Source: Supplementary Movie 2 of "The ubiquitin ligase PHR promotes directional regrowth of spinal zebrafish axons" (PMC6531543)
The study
The authors use a laser to cut the Mauthner axon, a single large-calibre axon running along the ventral spinal cord, in living, anaesthetised zebrafish larvae about 5 days old. They image the axon afterwards on a spinning disc confocal microscope and test candidate genes for roles in its response to injury.

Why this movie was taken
It is part of the basic description of the injury assay. It shows the distal stump, the part of the axon beyond the cut and separated from the cell body; the cut itself is made at the ninth body segment. The matching figure views the stump at the level of the anus, probably the same place here. Green is most likely membrane-bound citrine driven in the Mauthner neuron by Gal4-UAS. No mutation or drug is mentioned for this movie. Single panel; the printed clock runs from 20:00 h to 30:40 h, matching hours after the cut; 129 frames, so about 5 min apart. Scale bar 30 µm.

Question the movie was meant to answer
What does the distal stump look like over this period after the cut, and does it change, when and how?

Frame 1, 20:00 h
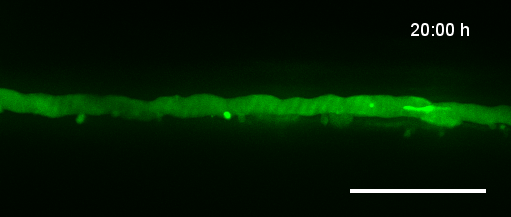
The Mauthner neuron sits in the hindbrain and sends one giant myelinated axon down the ventral spinal cord, where short collaterals drive motor neurons and interneurons for the fast escape bend. The cell body normally supplies this axon with proteins and organelles by axonal transport. The laser cut has ended that supply, so the distal stump filmed here lives on what it already holds.

In other severed axons, loss of the labile NAD-synthesising enzyme NMNAT2 lets SARM1 destroy NAD, and after a quiet latent phase calcium enters and the axon fragments. The movie tests whether and when this stump breaks down, though the membrane reporter shows shape and continuity, not NAD, calcium or conduction.

Twenty hours after the cut, the stump is still one unbroken cylinder about 4–5 µm wide, with membrane-bound citrine along its whole visible length and no gaps or separated fragments. Small knobs along one flank are probably the stubs of collaterals. The gently wavy outline and the bright streak beside a local narrowing could be early membrane folding, or normal features such as a node or branch point; one frame cannot decide. The stump therefore appears structurally intact, probably still in its latent phase.

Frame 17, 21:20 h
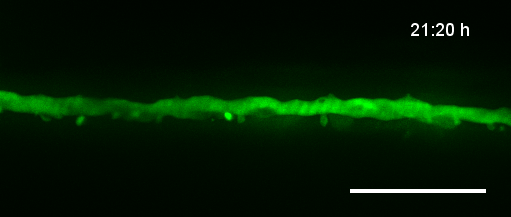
The severed stump is still one continuous axon, but it is steadily losing width and its smooth shape. Over 80 minutes its citrine-lined trunk becomes about a quarter narrower around the largest collateral stub, from roughly 4.2 to 3.2 µm, and its outline grows more irregular, with small pointed bumps rising from one flank and brighter and dimmer patches developing inside. The labelled signal per length of trunk does not fall, so the membrane is being packed into a thinner tube rather than lost. The change is gradual and no gap opens, so this is remodelling rather than fragmentation. It could follow if the cytoskeleton or the axon's fit within its myelin begins to alter. Weakly labelled cells beside the axon dim over the same period, so the focal plane is probably drifting too and may add to the change.

The bright streak shortens and fades, and is essentially gone by 20:55, so a permanent node or branch point is now a less likely explanation than a temporary membrane fold or one that left the focal plane. The stump is probably late in its latent phase, but the shape changes alone do not show that SARM1 activation or calcium entry has begun.

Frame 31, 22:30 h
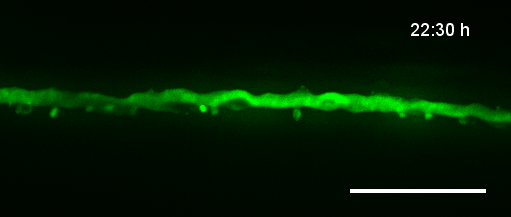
The severed stump is still in one piece, but its trunk keeps slimming and its inside is becoming less uniform, which suggests slow loss of volume or internal reorganisation before any break. Around and just beyond the largest stub it narrows by a further tenth or so, from roughly 3.2–3.8 to 2.9–3.3 µm, and its citrine signal becomes more concentrated. On the far side of that stub the trunk arches more tightly around a dim oval with a faint citrine rim, and a second dim patch farther along becomes ring-shaped. These could be vacuoles, local swellings of the axon membrane, or places where myelin indents it; the reporter cannot separate these. One flank knob also turns into a hollow loop, while the oblique bands across the trunk fade, so those folds were probably temporary.

The collateral stubs and trunk shift together with their spacing almost unchanged. The axon is therefore thinning without shortening, and the movement is probably drift of the larva. Nothing here shows the abrupt beading or gaps of fragmentation.

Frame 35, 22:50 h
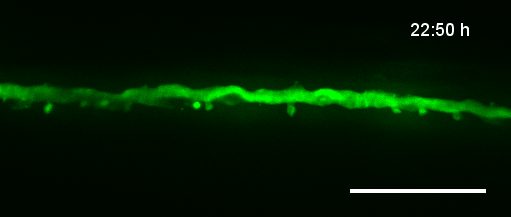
The severed stump holds its form over these 20 minutes, so whatever is reshaping it acts over hours and has not yet tipped into rapid breakdown. The citrine-labelled membrane remains continuous, and the trunk keeps nearly the same calibre in the middle stretch. The collateral stubs keep their shapes and spacing while the whole axon shifts smoothly, as expected from drift of the larva rather than retraction.

The dim oval beneath the arch persists in every frame at about the same size, so it is a stable feature, not a passing ripple. The smaller ring farther along flattens and partly fills in, and the hollow loop on the flank loses its clear outline. Modest membrane rearrangement could do this, but so could a slight change in focal plane. Faint cross-bands still mark the trunk just beyond the ring, so the earlier fading of such folds was not complete. The stump is probably still in its latent phase, although shape alone cannot show whether NAD is already falling.

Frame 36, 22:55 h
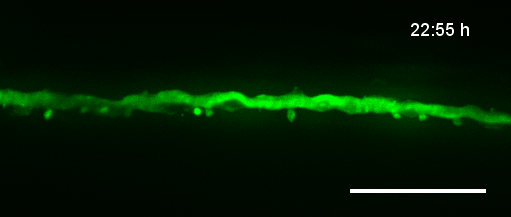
The severed stump did not visibly change its structure in these five minutes. The whole axon shifts sideways by about 1 µm, and trunk, collateral stubs and the small peak on the opposite flank all move together with the same spacing. This is drift of the larva, since an axon that was retracting or breaking would change its length or the distances between its branches.

The citrine-labelled membrane stays continuous and keeps its calibre. The dim oval under the arch and the small ring farther along, with its brighter core, both survive the shift, so they are probably real membrane-bounded structures within or against the axon rather than passing focal effects. The largest stub keeps its neck to the trunk, so this collateral has not visibly pinched off. The stump is still probably in its latent phase, with no beading or gaps to mark the start of fragmentation.

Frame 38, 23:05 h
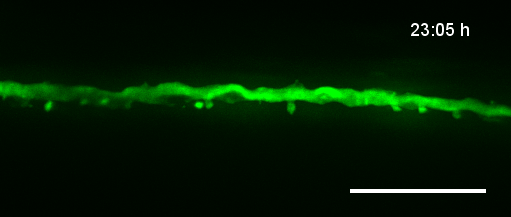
The severed stump stays structurally stable over these ten minutes, with no sign yet that slow remodelling has turned into fragmentation. Its citrine-labelled membrane remains continuous, and the trunk keeps its calibre and its wavy course. The whole axon moves sideways by about another 1.5 µm, but the collateral stubs and the small peak on the opposite flank travel with it at nearly unchanged spacing, so the larva is probably still drifting and the axon is not retracting.

The dim oval under the arch persists. The ring farther along keeps its brighter core, but its dark surround becomes less distinct. Membrane could be closing around this pocket, although a small focal change would look the same. The largest stub remains joined to the trunk. At just over 23 hours after the cut, the stump is probably still in its latent phase; its intact shape cannot tell us whether NAD or calcium has begun to change.

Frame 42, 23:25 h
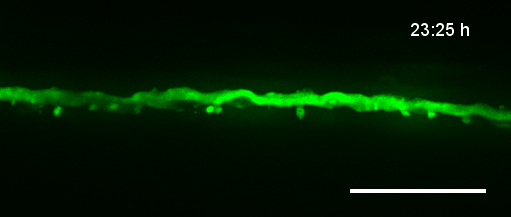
The severed stump stays whole over these 20 minutes, with only small local changes in its membrane outline and no step toward fragmentation. The trunk keeps its calibre and continuous citrine-labelled membrane. The trunk and most collateral stubs move together by about 2 µm along the axon's length, so the larva is still drifting and the stump is not retracting.

The dim oval under the arch persists, and the ring farther along regains a distinct rim. This argues against my earlier suggestion that membrane was closing that pocket; its blurring was more likely a focal effect. By 23:25 the largest stub shows a dim centre inside a labelled rim, as expected of a membrane-bounded swelling sliced through its middle, and it still meets the trunk. The small peak on the opposite flank stays pointed through 23:20, then looks lower and rounder. That could be a protrusion relaxing, but a single frame with a possible focal shift cannot establish it. The stump is probably still in its latent phase.

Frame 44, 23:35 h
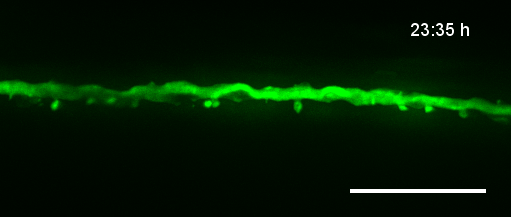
The severed stump does not visibly change its overall structure in these ten minutes, so about 23.5 hours after the cut it still shows no beading or gaps that would mark fragmentation. The citrine-labelled membrane stays continuous and the trunk keeps its calibre. Trunk and collateral stubs move together by about 1–1.5 µm, mostly sideways, with their spacing preserved, which again fits drift of the larva rather than retraction.

The largest stub keeps its neck to the trunk and its dim centre, so this collateral still looks like a membrane-bounded swelling joined to the axon. Opposite it, a faintly labelled bulge stays low and rounded in every frame, making a one-frame focal effect less likely, though it could still be a sustained focal shift. The ring farther along loses its clear rim again by 23:35. Because it has blurred and recovered before, this is probably focus rather than membrane closing. The stump is probably still in its latent phase.

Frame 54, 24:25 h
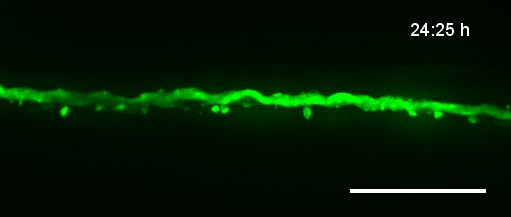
The severed stump stays in one piece through 24:25 h, a day after the cut, while its surface keeps remodelling slowly. The citrine-labelled membrane has no gap, and the trunk is at most marginally slimmer in the middle stretch. Trunk and collateral stubs move together by about 2 µm lengthwise and 1 µm sideways with their spacing nearly unchanged, so this is drift of the larva rather than retraction.

The low bulge opposite the largest stub becomes more uneven, with a small knob at its edge that persists from about 24:00. The dim oval under the arch keeps its place and its labelled outer rim shows more clearly at the end. Slow folding or loosening of the axon membrane as the trunk loses volume could explain both, though slightly sharper focus could too. The largest stub still joins the trunk. Without rapid beading, the stump is probably still latent; its shape cannot tell us whether SARM1 is already active.

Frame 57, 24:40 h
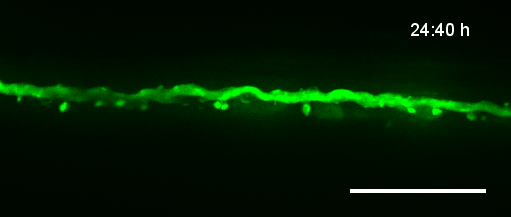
The severed stump stays whole over these 15 minutes; what changes is how clearly the tissue beside it is seen. The axon's citrine-labelled membrane remains unbroken, its trunk holds its calibre, and trunk and stubs shift sideways together by about 1 µm, again fitting larval drift.

A faint, smooth-edged patch roughly 6 µm long returns next to the largest stub at 24:30 and becomes clearer through 24:40, with weaker patches beneath the arch and near stubs farther along. They already lay in the same places beside the axon at 20:00 and faded over the next two hours, so these are probably neighbouring cells with weak reporter or natural fluorescence coming back into the focal plane. They are far dimmer than the axon and keep their positions beside it, which argues against a phagocyte arriving or membrane leaking from the axon.

The return of this tissue also tests the thinning. The neighbours were in view at the start when the trunk was over 4 µm wide, and they are in view again now that it is about 2.5 µm, so a change of focus alone does not explain the slimmer axon.

The stub necks look fainter by 24:40, which the focal shift could explain, so I would not call collateral detachment. The stump is probably still latent.

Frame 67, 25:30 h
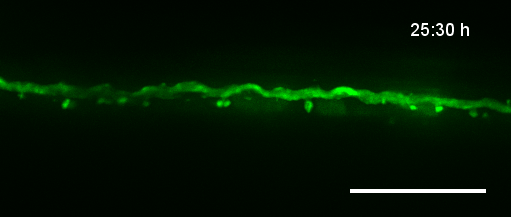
The severed stump remains continuous and goes on thinning slowly, with no step toward fragmentation. Its trunk loses about another tenth of its width between 24:40 and 25:25, and the collateral stubs keep their spacing while the whole axon drifts.

The small changes are at its surface. A tiny labelled speck that sat at the edge of the low bulge opposite the largest stub stands free of the trunk about 2.5 µm away at 25:05 and 25:10, touches the trunk again at 25:15, and by 25:20 a similar knob tips the other side of the bulge. It may be one mobile vesicle or the tip of a fine protrusion moving along the flank; frames five minutes apart cannot prove that it is the same speck.

At 25:30 citrine signal falls by about a third along most of the trunk and in several stubs, and the bulge is hard to see, though a faint speck still marks its outer edge. The neighbouring patch beside the largest stub stays about as bright, so lower illumination alone is an unlikely cause. All of this is in a single frame and affects the long trunk at once, so a focal shift is the safest reading; loss of labelled membrane, or a response of the acid-sensitive citrine to a changed interior, is not shown. The stump is probably still latent.

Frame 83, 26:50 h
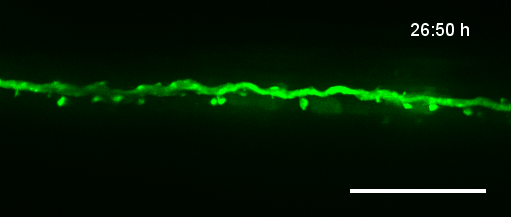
The severed stump stays in one piece through 26:50 h while its trunk goes on slimming, so it is still moving slowly toward a thinner tube rather than breaking. Citrine signal in trunk and stubs is back to nearly its earlier level in the very next frame, at 25:35, and stays strong, which membrane loss would not allow; the dimming at 25:30 was therefore most likely a brief focal change.

Around the largest stub the trunk narrows from about 2.1 to 1.6 µm, fastest between about 26:35 and 26:45, and the neighbouring stretches slim too. The low bulge opposite that stub is visible again with its small knob at 25:35, then shrinks to a small nub by 26:50. Gradual loss of volume or of cytoskeletal support would draw in both trunk and bulge, though the reporter cannot tell these apart.

A short neck, clear from 25:35 and forked in later frames, joins the paired collateral stubs to the trunk, so they remain attached and earlier faint necks were probably out of focus. Spacing between stubs is unchanged, so the axon is not retracting. Without beading or gaps, fragmentation has not visibly begun.

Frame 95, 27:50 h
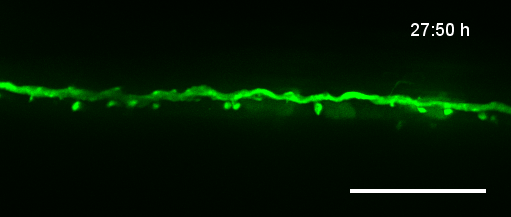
The severed stump is still one unbroken axon almost 28 hours after the cut, so slow adjustment continues without fragmentation. The citrine-labelled membrane shows no beads or gaps. The trunk around the largest stub stays close to the slimmer width of my last note and loses only about another tenth. Trunk and stubs move together by about 3 µm lengthwise and 1 µm sideways with their spacing kept, as expected of larval drift.

A very fine, hooked process comes into view on the flank opposite the collateral stubs. It starts as a tiny nub at about 26:50, stands out as a short spur by 27:00–27:05, reaches roughly 2–3 µm at 27:10 and is a curved thread about 5 µm long at 27:15. After that it changes little and keeps its place as the axon drifts. Its visible end moves outward over these 25 minutes, so it could be a new, fast-growing protrusion from this axon or a neighbouring neurite, but a pre-existing thin branch tilting into the focal plane would look the same. The stump probably remains latent, though its intact membrane cannot reveal its NAD or calcium state.

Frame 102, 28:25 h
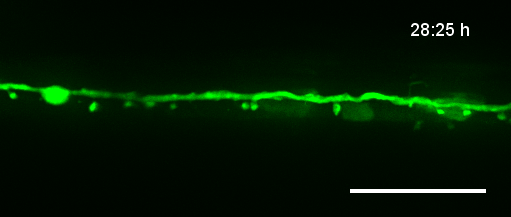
The severed stump has probably left its latent phase: after hours of slow change, it forms a large swelling within about 25 minutes. At 28:00 the membrane bulges on one flank beside a fine spur. By 28:10 this is a distinct dome, and by 28:25 it is a citrine-filled bead about 6 µm long and 4 µm across. It grows in place and stays joined to the trunk, while the adjoining trunk thins to narrow necks. Axonal contents and membrane are probably being displaced into a locally weakened spot, perhaps a branch point or gap in the myelin.

Between 28:20 and 28:25 much of the remaining trunk also slims and straightens, losing its flank bumps. The stubs keep their spacing, so the stump is not retracting, though a focal shift may add to this one-frame change. In other severed axons, such beading follows NAD loss, calcium entry and cytoskeletal breakdown; none is measured here. No clear gap has opened, so this is beading rather than completed fragmentation.

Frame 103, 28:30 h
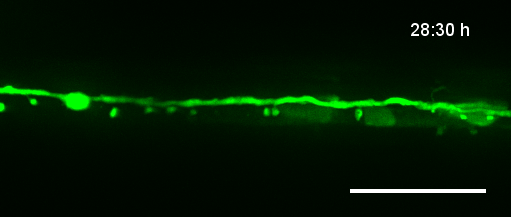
The severed stump holds its beaded state over these five minutes. The swelling has stopped enlarging for now and instead rounds up, going from a one-sided dome to a more compact, nearly symmetrical oval about 5.5 by 4 µm. A bead would round up like this if membrane tension were shaping it after the cytoskeleton inside had weakened, though the reporter cannot show that.

The trunk's slimmer, smoother form persists, so a one-frame focal effect is now a less likely explanation for the slimming in my last note. Narrow, dimmer necks still join the bead to the trunk on both sides, and no gap has opened. The trunk, bead and collateral stubs move together by nearly 5 µm along the axis with their spacing almost unchanged, again fitting drift rather than retraction.

Drift also brings into view a small bump on the trunk beyond the bead. It could be another swelling starting, but its earlier state was out of view. The stump is probably between first beading and fragmentation.

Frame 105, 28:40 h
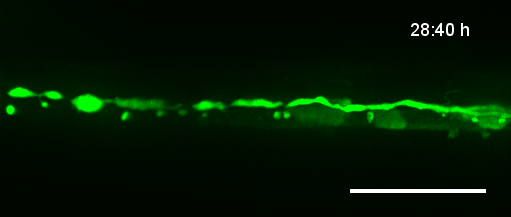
The severed stump now fragments, about 28.6 hours after the cut, ending a latent phase of many hours within roughly ten minutes. By 28:35 the thin, dim stretch midway between the large bead and the paired collateral stubs has a gap. By 28:40 the axon is also interrupted beside the large bead, farther along the trunk and at the paired stubs, leaving pieces about 4–12 µm long. Beyond those stubs it remains continuous, so breakdown is not simultaneous everywhere.

The smooth trunk next to the bead becomes two thicker spindles, one where I suspected a starting swelling. Its contents have probably flowed into them as membrane tension pinches a tube whose cytoskeleton has failed, probably through calcium-activated proteases. A fine thread joins the spindles, and a collateral meets it there; with the break at the paired stubs, this suggests that branch points, probably gaps in the myelin, are weak sites. Threads too thin to see may cross other gaps. Stub spacing is unchanged, so fragments draw in locally rather than the whole axon retracting.

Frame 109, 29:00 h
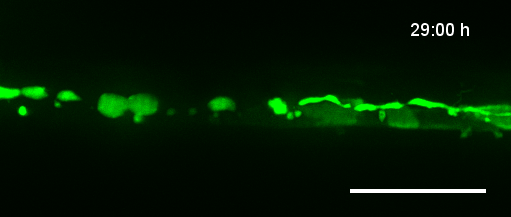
The stump's fragmentation now spreads, as its pieces round up and breaks reach the stretch beyond the paired stubs that was still continuous at 28:40. Two necks are pinching there by 28:45, and by 28:55–29:00 both are so thin that the stretch has at least two interruptions. Failure therefore advances along the axon over tens of minutes, although the order does not show whether a signal travels or some regions simply fail later.

The long, dim fragment beside the large bead draws in from about 15 to 6.5 µm, and the one ending at the paired stubs from about 11 to 4 µm. Gaps widen to 7–11 µm while collateral remnants hold their spacing, stranding some in the gaps. Surface tension probably rounds these pieces once their cytoskeleton has failed.

The large bead widens and dims, perhaps by taking in water and spreading its labelled membrane, though focus may contribute. By 29:00 it touches its rounded neighbour, but a notch remains, so fusion is unproven. No phagocyte is seen engulfing the pieces.

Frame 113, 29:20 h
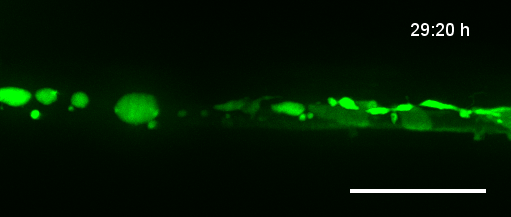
The axon's fragments now behave like soft droplets, and breakdown spreads further into the stretch beyond the paired stubs. The large bead and its neighbour, whose fusion was uncertain in my last note, lose the notch between them by 29:05. They then relax from a rod about 13 µm long into one oval about 10 by 7 µm. Such merging fits membranes joining under tension with little cytoskeleton left to resist. A tapered piece nearby also rounds into a sphere by 29:10.

Other fragments take different paths. The next one along dims abruptly by 29:05 and stays ragged, with faint wispy extensions. Its area grows by about half while its total signal falls by only about an eighth, so it dims mainly because its label spreads out. It probably burst or collapsed; quenching of citrine by an acid compartment is not needed to explain it, and no engulfing cell is identifiable. The lumpy piece at the paired stubs rounds up, then becomes longer and dimmer, probably by swelling within the myelin tube. The arched stretch beyond it holds until 29:15, then contracts from about 11 to 7 µm by 29:20, so local failure remains staggered but quick.

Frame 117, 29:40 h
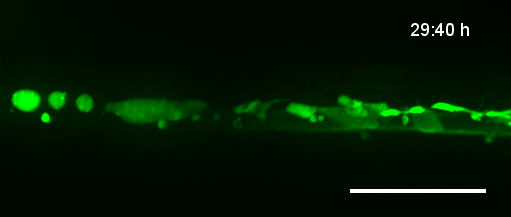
The axon's fragments now seem to pass through a shared sequence: they round into droplets, then abruptly lose that form. The fused bead becomes nearly spherical by 29:25, about 8.5 µm across, but by 29:30 it is dimmer and spreading along the axon's path, and by 29:40 it is a faint, ragged strip about 22 µm long. The contracted piece beyond the paired stubs repeats this, forming a 4 µm sphere by 29:30 and collapsing into dim lobes by 29:35.

The fused bead's total citrine signal stays almost constant as it spreads over about 60% more area, so its membrane is redistributed rather than removed or quenched by acid. Surface tension cannot stretch a sphere, so these membranes have probably burst and spread through the space left within the myelin. Glia or a phagocyte could also squeeze or reshape a fragment, though none is identifiable. The piece at the paired stubs, which I attributed to swelling, may likewise have ruptured.

Nearby fragments are at an earlier step: the largest becomes rounder and another appears to absorb its small bud. Farther along, bright beads stay linked by threads, so breakdown remains staggered.

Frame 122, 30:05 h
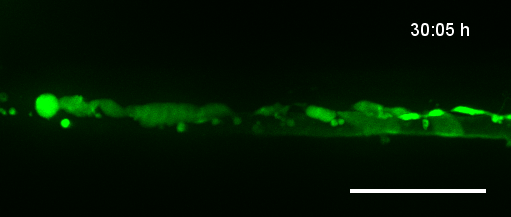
The axon's breakdown passes to two more fragments, supporting the sequence of rounding and then collapse. The small sphere nearest the ragged strip loses its round outline and stretches toward the strip by 29:45. The next sphere follows by 29:50, and by 30:05 both are lobed, uneven bodies filling the gaps between the largest fragment and the strip. Each changes within about five minutes, one after its neighbour, so rupture may spread locally, or debris may spread along the myelin tube and disturb the next piece.

Both were already dimmer than the largest fragment and lose little further signal, so bursting is less certain here. Squeezing or reshaping by glia or a phagocyte could do the same, though neither is identifiable. Touching outlines do not prove that the membranes have fused.

The largest fragment instead tightens from an oval into a bright sphere about 5 µm across, so its membrane is probably still sealed. Bright beads farther along persist while everything drifts about 4 µm lengthwise, so collapse remains staggered.

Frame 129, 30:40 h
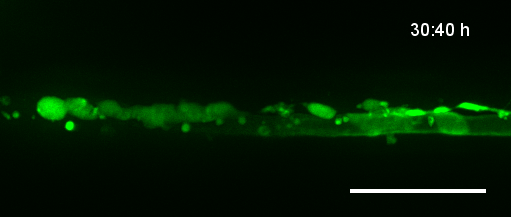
The fragments now break down more gradually, and by the end of the movie none has been cleared from view. The largest fragment, which I took to be sealed, slowly widens from a 5 µm sphere to an oval about 6.5 by 5 µm. It also dims by about a quarter at 30:15 and wavers, regaining much of that signal by 30:30. Nearby tissue brightens meanwhile, so part of the dimming is probably focal, and the change of shape is the firmer sign that it may be taking in water or starting to lose its round form. It has not collapsed.

The ragged strip divides into several rounded lobes, clearest from 30:30. Freely scattered debris would not round up, so much of it is probably resealed vesicles or pieces enclosed by glia or a phagocyte. Bright specks sharpen in its neighbours, perhaps compacted membrane.

Farther along, bright beads persist, and the broad, faintly labelled neighbouring cells keep their outline, so destruction appears confined to the severed axon. The stump thus stayed continuous for over 28 hours, then beaded and fragmented in under an hour, with fragments still remodelling two hours later.

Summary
The Mauthner cell body normally supplies its giant axon by transport, so the severed stump lives on what it already holds. In other severed axons, NMNAT2 loss lets SARM1 destroy NAD, and calcium entry then dismantles the cytoskeleton; in zebrafish sensory axons a late calcium rise coincides with fragmentation (PMC6992705). None of these is measured here.

From 20:00 h to about 28:00 the citrine-labelled membrane stayed continuous while the trunk slimmed steadily, from about 4.3 µm to about 2.2–2.8 µm by 25:30 and 1.5–2 µm by 28:00. Collateral stubs kept their spacing, so whole-axon shifts were larval drift rather than retraction. A dimming at 25:30 lasted one frame.

Between 28:00 and 28:25 a large bead formed as neighbouring trunk thinned. A gap appeared at 28:35 and several more by 28:40, and by 29:00 breaks had reached stretches that had been intact. Pieces rounded up and some merged, probably because surface tension met little cytoskeletal resistance. From about 29:05 several lost their round form and dimmed, mainly because their label spread out: the fused bead kept almost all its signal. At 30:40 lobed remnants and bright beads still filled the axon's path.

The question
The distal stump changes in two phases. It remains one continuous, steadily thinning axon for over 28 hours after the cut (20:00, 23:05, 25:30), then beads from about 28:00 and fragments from 28:35, with breakdown widespread by 29:00 (28:40 and 29:00). Fragments then round, merge or collapse, without being cleared by 30:40.

The movie answers clearly what happens and when for this axon over this stretch, and the pattern matches delayed Wallerian degeneration. It answers how only partly: the shape sequence is visible, but its molecular cause is not. One animal cannot give typical timing; after distal spinal injury in another zebrafish study, the cut-off Mauthner axon had degenerated within 24 h in all 14 cases (PMC7293241). The first 20 hours were not filmed here.

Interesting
First, the trunk lost over half its width in the eight hours before breaking. Its signal per length did not fall for the first few hours, so the membrane was at first packed rather than lost. I am fairly sure of the thinning, because neighbouring cells left and re-entered focus while it continued, and unsure of the cause; cytoskeletal loss or water loss would fit, and either could be a warning stage. Volume imaging with a neurofilament or microtubule reporter, alongside uncut axons, would test it.

Second, breaks were staggered over tens of minutes, with the stretch beyond the paired stubs failing later. In cut mouse nerves fragmentation sweeps along at 24 mm/h or more (PMC549193), which would cross this field in under a minute, so a slower signal or local differences in vulnerability, for example at branch points, fits better here. The order is clear; the mechanism is a guess. Calcium and myelin reporters over a longer field, repeated in several animals, would separate them.

Third, some collateral remnants stayed compact and in place beside trunk gaps, and several stubs had brightened two- to threefold by 24:25, long before the break. Synaptic contacts may anchor them, or they may already have been sealing off; part of the brightening may be focus. I am moderately sure they persist, but not that they are intact. A synaptic marker and a cytoplasmic dye would test this, with longer filming to follow their clearance.

